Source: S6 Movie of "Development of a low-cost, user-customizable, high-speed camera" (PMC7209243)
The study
The authors build a standalone monochrome high-speed camera (PYTHON 1300 CMOS sensor, up to 1280x1024 pixels), mount it on microscopes and test it on the nematode Caenorhabditis elegans, filming behaviours and GFP-carrying animals.

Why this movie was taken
It tests filming of transgenic animals carrying a GFP reporter at a raised frame rate. The caption says the worms carry hsp-4p::GFP (GFP under the hsp-4 promoter) and are in liquid medium. Recorded at 100 fps with 8x analog gain and slowed to 30 fps, so consecutive recorded frames are 10 ms apart; some frames in this file may be repeats. One panel, greyscale only, so GFP has no colour of its own. No clock or scale bar is visible; magnification and which of the two microscopes was used are not stated. Unsure: the frames look like transmitted light (grey worms on a lighter grey field) rather than GFP on a dark field, so the match of file to caption rests on file number, and how much signal is GFP is unknown.

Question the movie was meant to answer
What can be seen of these animals and their movement at this frame rate and gain, and what is the image quality?

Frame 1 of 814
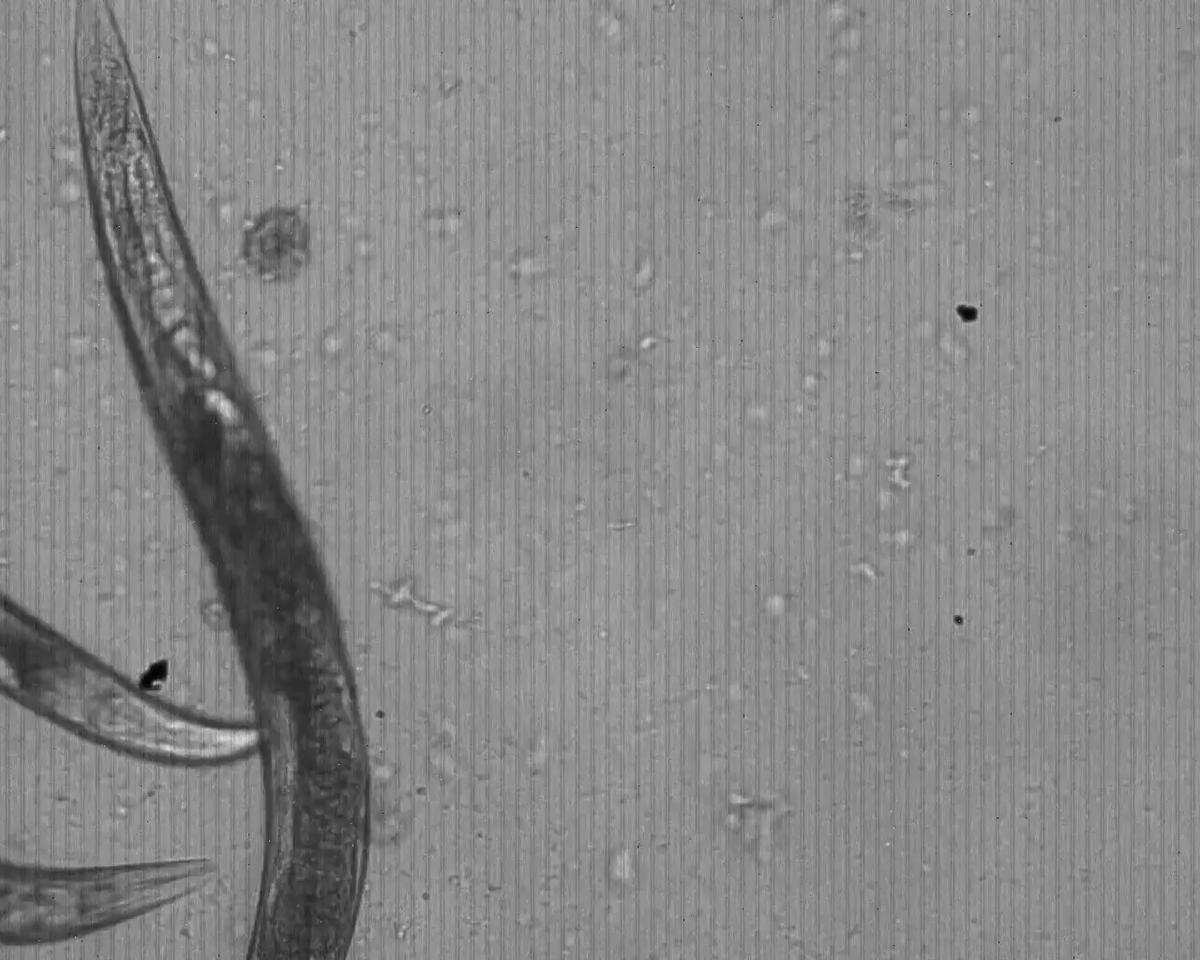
Parts of at least three *C. elegans* lie in the liquid, each a muscular tube under internal pressure, wrapped in flexible cuticle around a gut and gonad. From other work, motor neurons excite body-wall muscle on one side while GABA neurons relax the opposite side, and the alternating bends travel along the body. Swimming adults typically bend at about 2 Hz, so sampling every 10 ms would give roughly 50 recorded frames per cycle, enough to follow each bend if they swim here.

The stated reporter, hsp-4p::GFP, reports the endoplasmic reticulum's unfolded-protein response: IRE-1 and XBP-1 switch on the promoter of this BiP chaperone gene. This frame cannot show reporter activity, because the worms' contrast appears to be transmitted light. The largest worm's dark mid-body is probably intestine, whose fat and gut granules scatter and absorb light, while its end is paler and tapered; bright patches there need not be GFP. Whether any of the three visible ends is head or tail is unclear from one frame, because both ends of this animal taper.

The largest worm holds a shallow curve, so its muscle tone or recent contraction differs between sides. A second worm's pale tip meets or passes beneath it. One frame cannot tell active swimming from rest, and sensor striping limits the reading of fine tissue texture.

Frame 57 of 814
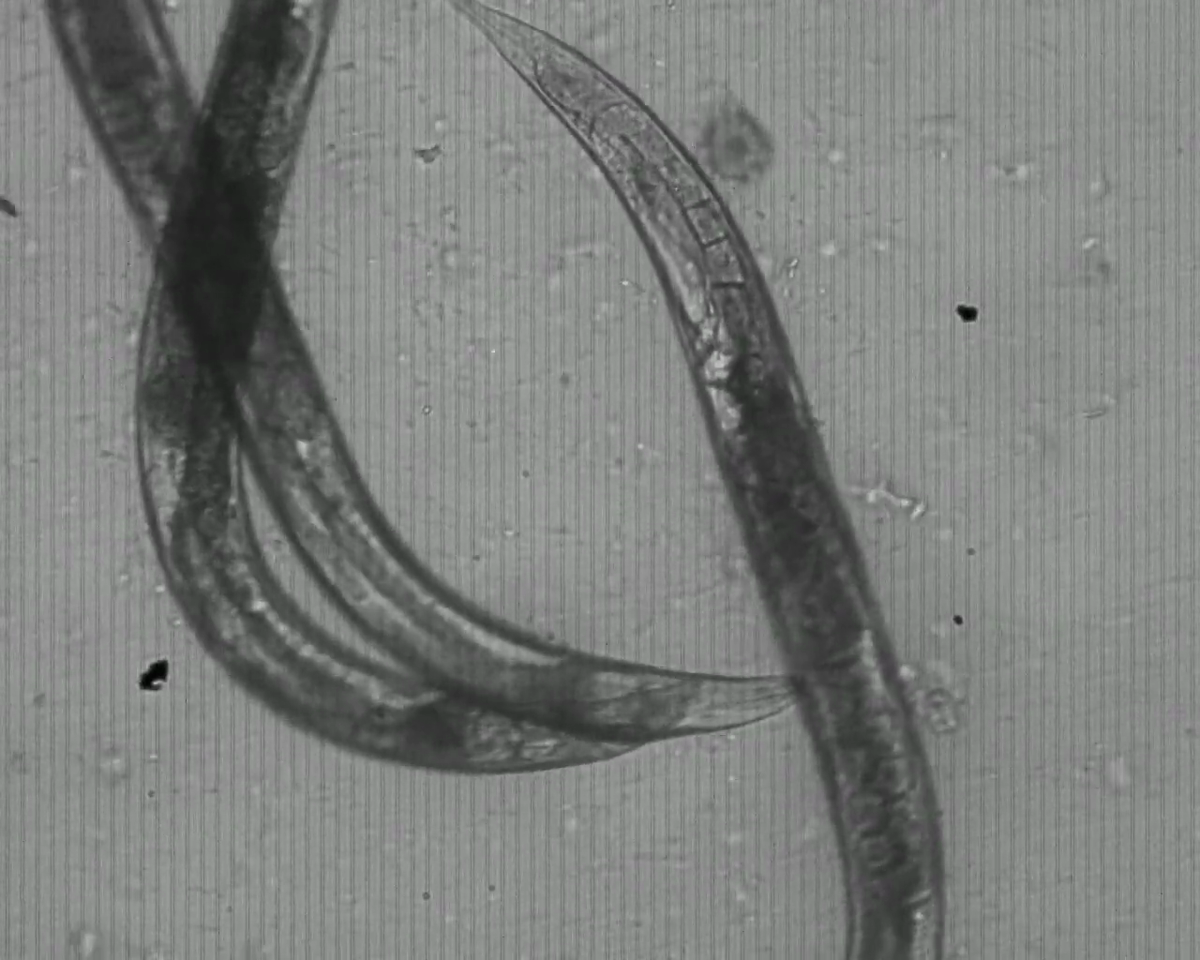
The largest worm is passing a bend along its body toward its tapered end. The outward curve began well behind the dark gut, moved forward through it, and now lies in the pale region near the tip, while mid-body has straightened. Probably muscle contraction is shifting sequentially from segment to segment, with relaxation opposite. Relative to the suspended debris, the gut moves less than a body width away from that tip, as expected if the wave pushes water toward it. The fine point and this direction favour tail and forward swimming, though anatomy is not decisive.

Most of the worms' common displacement is not swimming: debris moves with them, so stage or liquid shifted. The second and third worms stay deeply curved, and their tapered ends come to overlap.

Where two bodies cross, their tissues absorb light in succession, making the darkest patch. The largest worm's bright beads become outlined compartments as tilt or focus changes, which favours refraction over GFP.

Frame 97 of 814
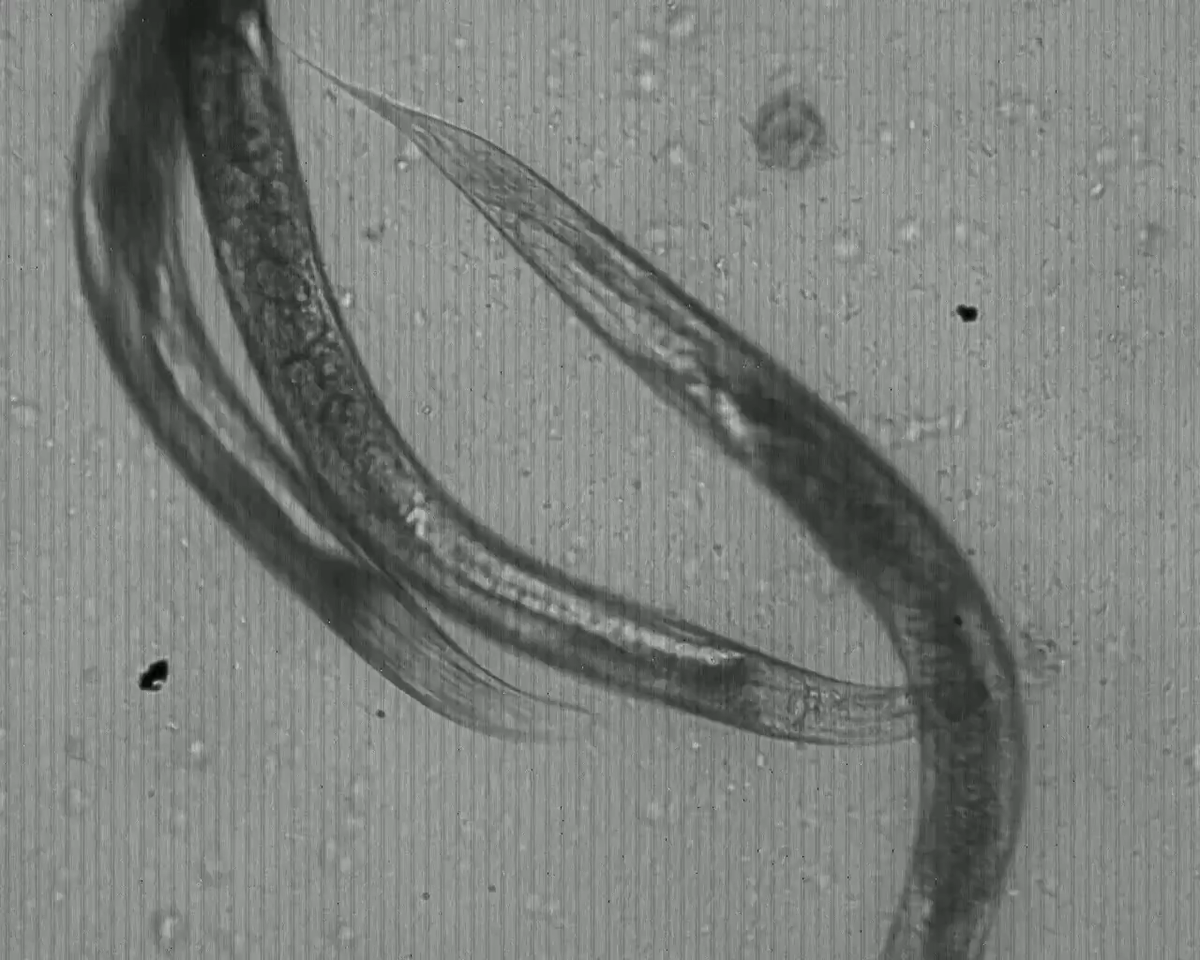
The largest worm is now bending strongly where its gut approaches the crossing with its neighbour, while the earlier curve near its tapered end relaxes and the region between stays nearly straight. Muscle on the concave side is probably shortening there as activity passes tailward. Nearby debris shifts outward more than distant debris, so the flank is pushing water as well as changing shape. Its end now shows a drawn-out whip, strengthening the tail reading.

The second worm pushes its pale end farther across the largest worm, and a rounded body appears just beyond where its dark gut stops. This is probably the pharynx's terminal bulb, the muscular pump that crushes bacteria. The third worm shows a similar outline beyond its dark gut, so both of these ends look like heads.

The third worm opens its deep curve and swings its head clear, fastest at the end, where its blurred tissue suggests motion, though defocus may contribute. All this fits within 0.4 s at most.

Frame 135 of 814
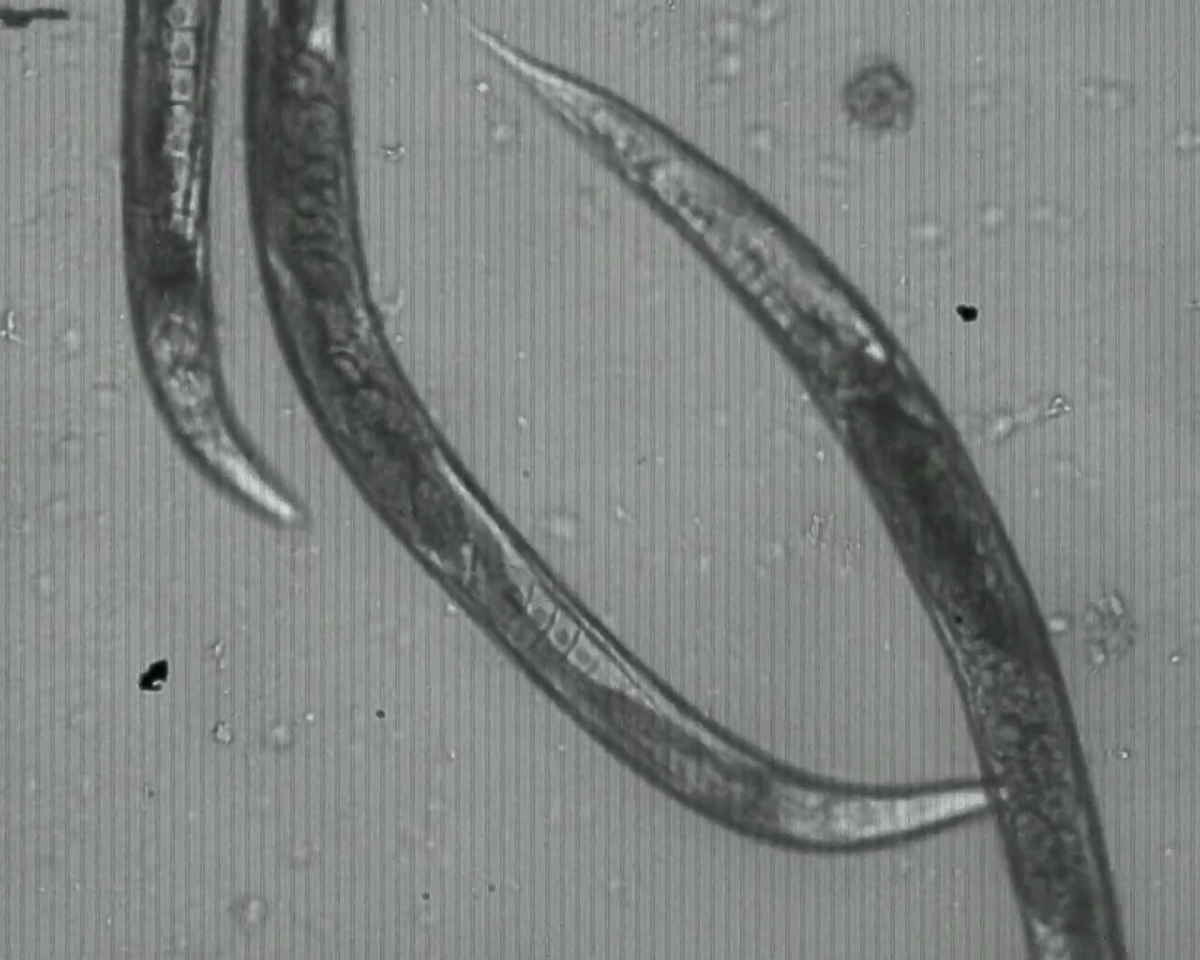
The largest worm's strong bend opens near the crossing and spreads as a shallower arc into the formerly straight region toward the whip tail. Muscle on the concave side there is probably relaxing as contraction passes to segments nearer the tail, which supports forward swimming. The second worm also unbends at mid-body, while its neck curves more sharply and its head no longer extends far across its neighbour.

The third worm pulls its head and front gut back together, past drifting debris, then nearly stops relative to the liquid. Its rounded pharynx-like structures strengthen the head reading. A reversal or bending of the unseen body could draw it back.

Clear, boxlike compartments, some with round centres, now line up in the second and third worms, probably oocytes with nuclei in the gonad; the largest worm's "beads" may be the same. Both heads start to glow just as the second worm's pharynx blurs from view and the head outlines thicken, so they are leaving the focal plane and acting as small lenses. This is not hsp-4 induction, since new GFP needs far longer than this interval of at most 0.4 s.

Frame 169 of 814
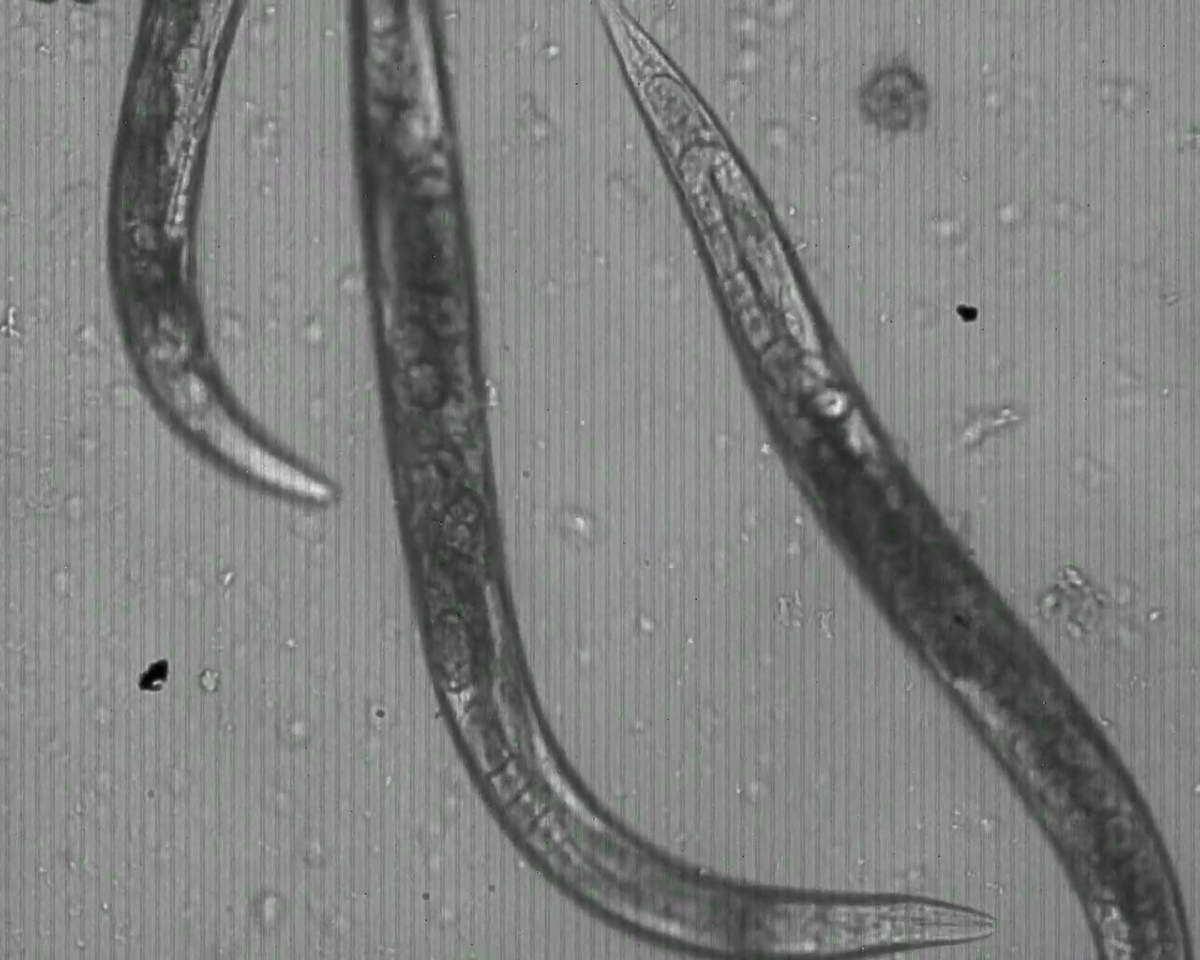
The largest worm is starting the opposite half of its undulation. Its broad arc straightens, then its gut takes a shallow reverse bend behind a new curve on the headward side, giving a slight S. The muscle that was shortened there is probably relaxing as the other side contracts. This interval of at most 0.34 s catches only the start of that reversal, not a whole half-cycle, so it gives no beat rate.

The second worm's head comes clear of its neighbour. Its curve concentrates around the oocyte-like row, which lay in a straighter stretch, while its neck straightens. This fits a bend travelling rearward, but the body behind straightens too, leaving direction uncertain. The third worm deepens its C as bending spreads from neck into front gut.

Sharper focus shows the largest worm's compartments beside an arched outline, probably the posterior gonad arm folding back. If these outlines were instead pharyngeal, my tail reading would fail, though the whip-like tip argues against that.

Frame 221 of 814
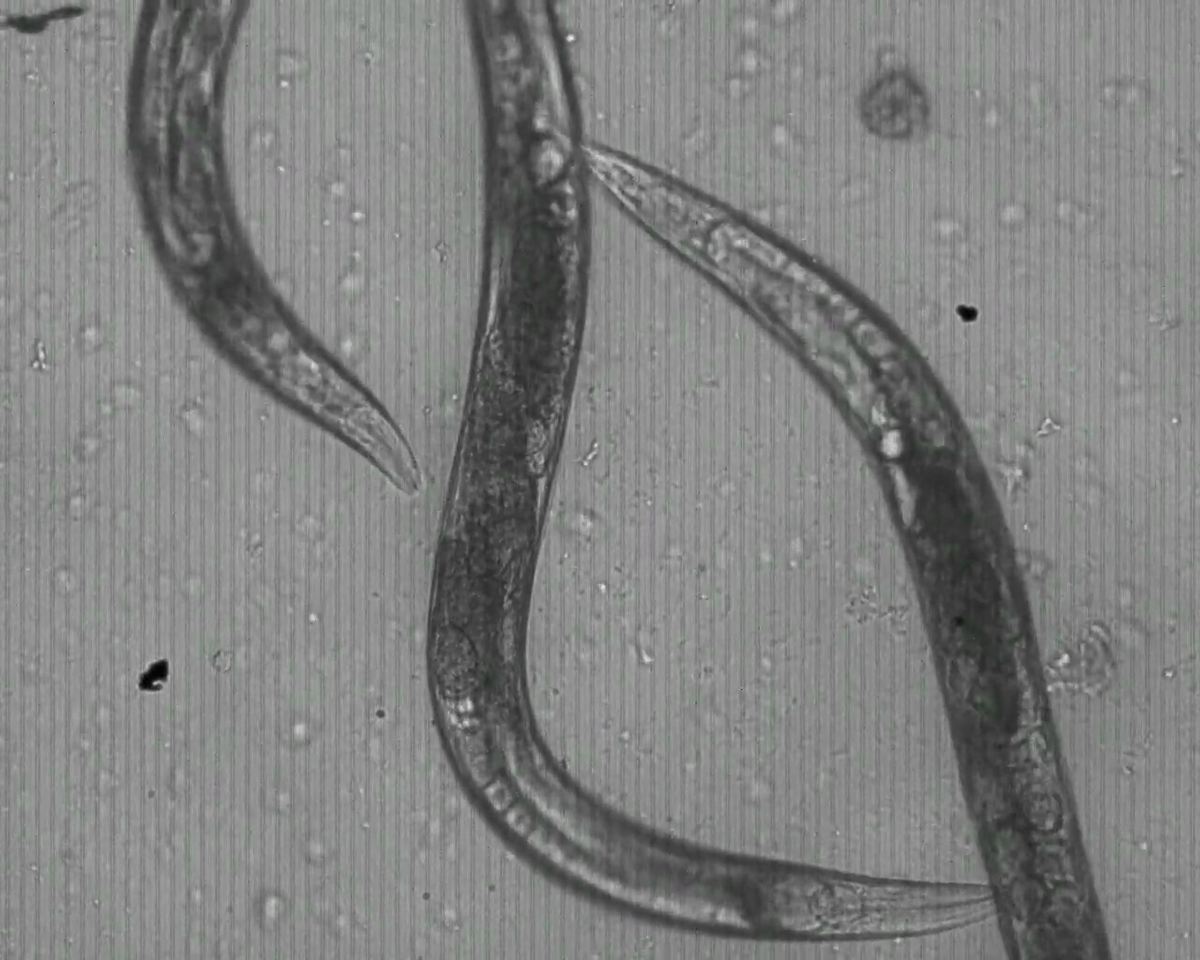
The largest worm sends its next bend tailward. The curve that lay on the headward side of the gut passes through the dark gut, which straightens behind it, and reaches the pale tail region, swinging the whip tip against its neighbour's flank. This supports sequential muscle contraction and forward swimming. The swing is fastest midway and then slows, perhaps because the tip meets the neighbour.

The same worm also appears to roll on its long axis: the oocyte-like row crosses from one flank through the midline to the other, while the bright body by the gut moves the opposite way. A roll turns the dorsoventral bending plane, so part of the change in curvature I assigned to opposing muscles at frame 169 may be rotation.

The second worm's bend moves away from its head and a counter-bend strengthens behind it, now favouring rearward propagation. The third worm's head sharpens and loses its brightness as it enters focus, arguing against GFP as the source of that glow.

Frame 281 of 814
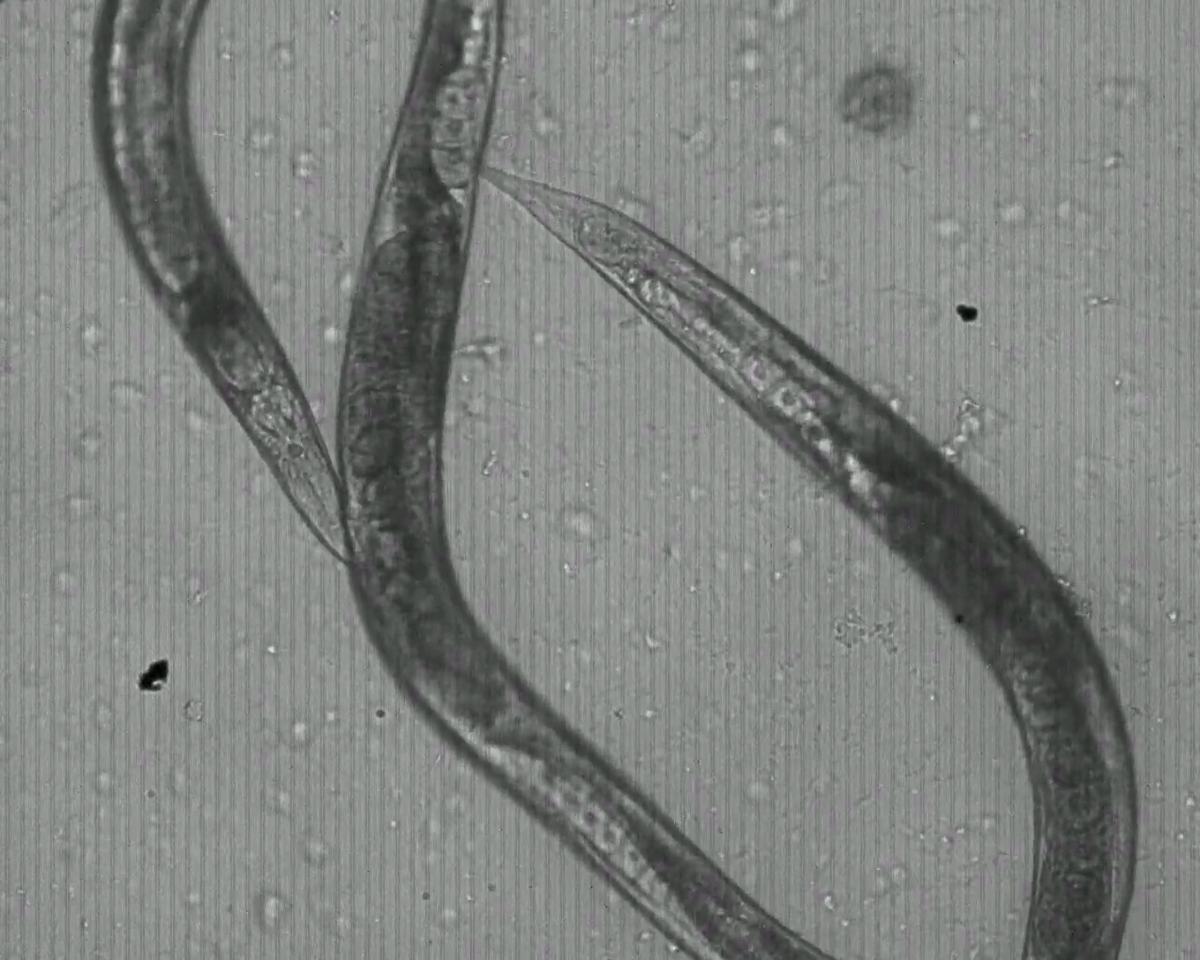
The second worm drives its pale end onward while its bend runs the other way, from the oocyte-like row into the dark gut. The oocyte-like stretch straightens, so muscle on its concave side is probably relaxing as neighbouring segments contract. This wave fits head-first propulsion. Its gut also sweeps sideways toward the third worm, carrying nearby debris along.

That flank meets the third worm's tip, which bends aside and slides along it, so some of this movement is probably passive pushing. Sharper focus shows two rounded swellings in line between that tip and the dark gut, the front one with a dark central spot. They fit the metacorpus and terminal bulb of the pharynx, which firms the head reading for the third worm although its tip tapers finely.

The largest worm's tailward bend fades and a same-sided bend forms headward of its gut. This is probably its next stroke, within at most 0.6 s, but the opposite bend is not clear. Its oocyte-like row crosses to the other flank, so the roll continues; a worm that has turned over can show opposite body sides bending toward the same side of view.

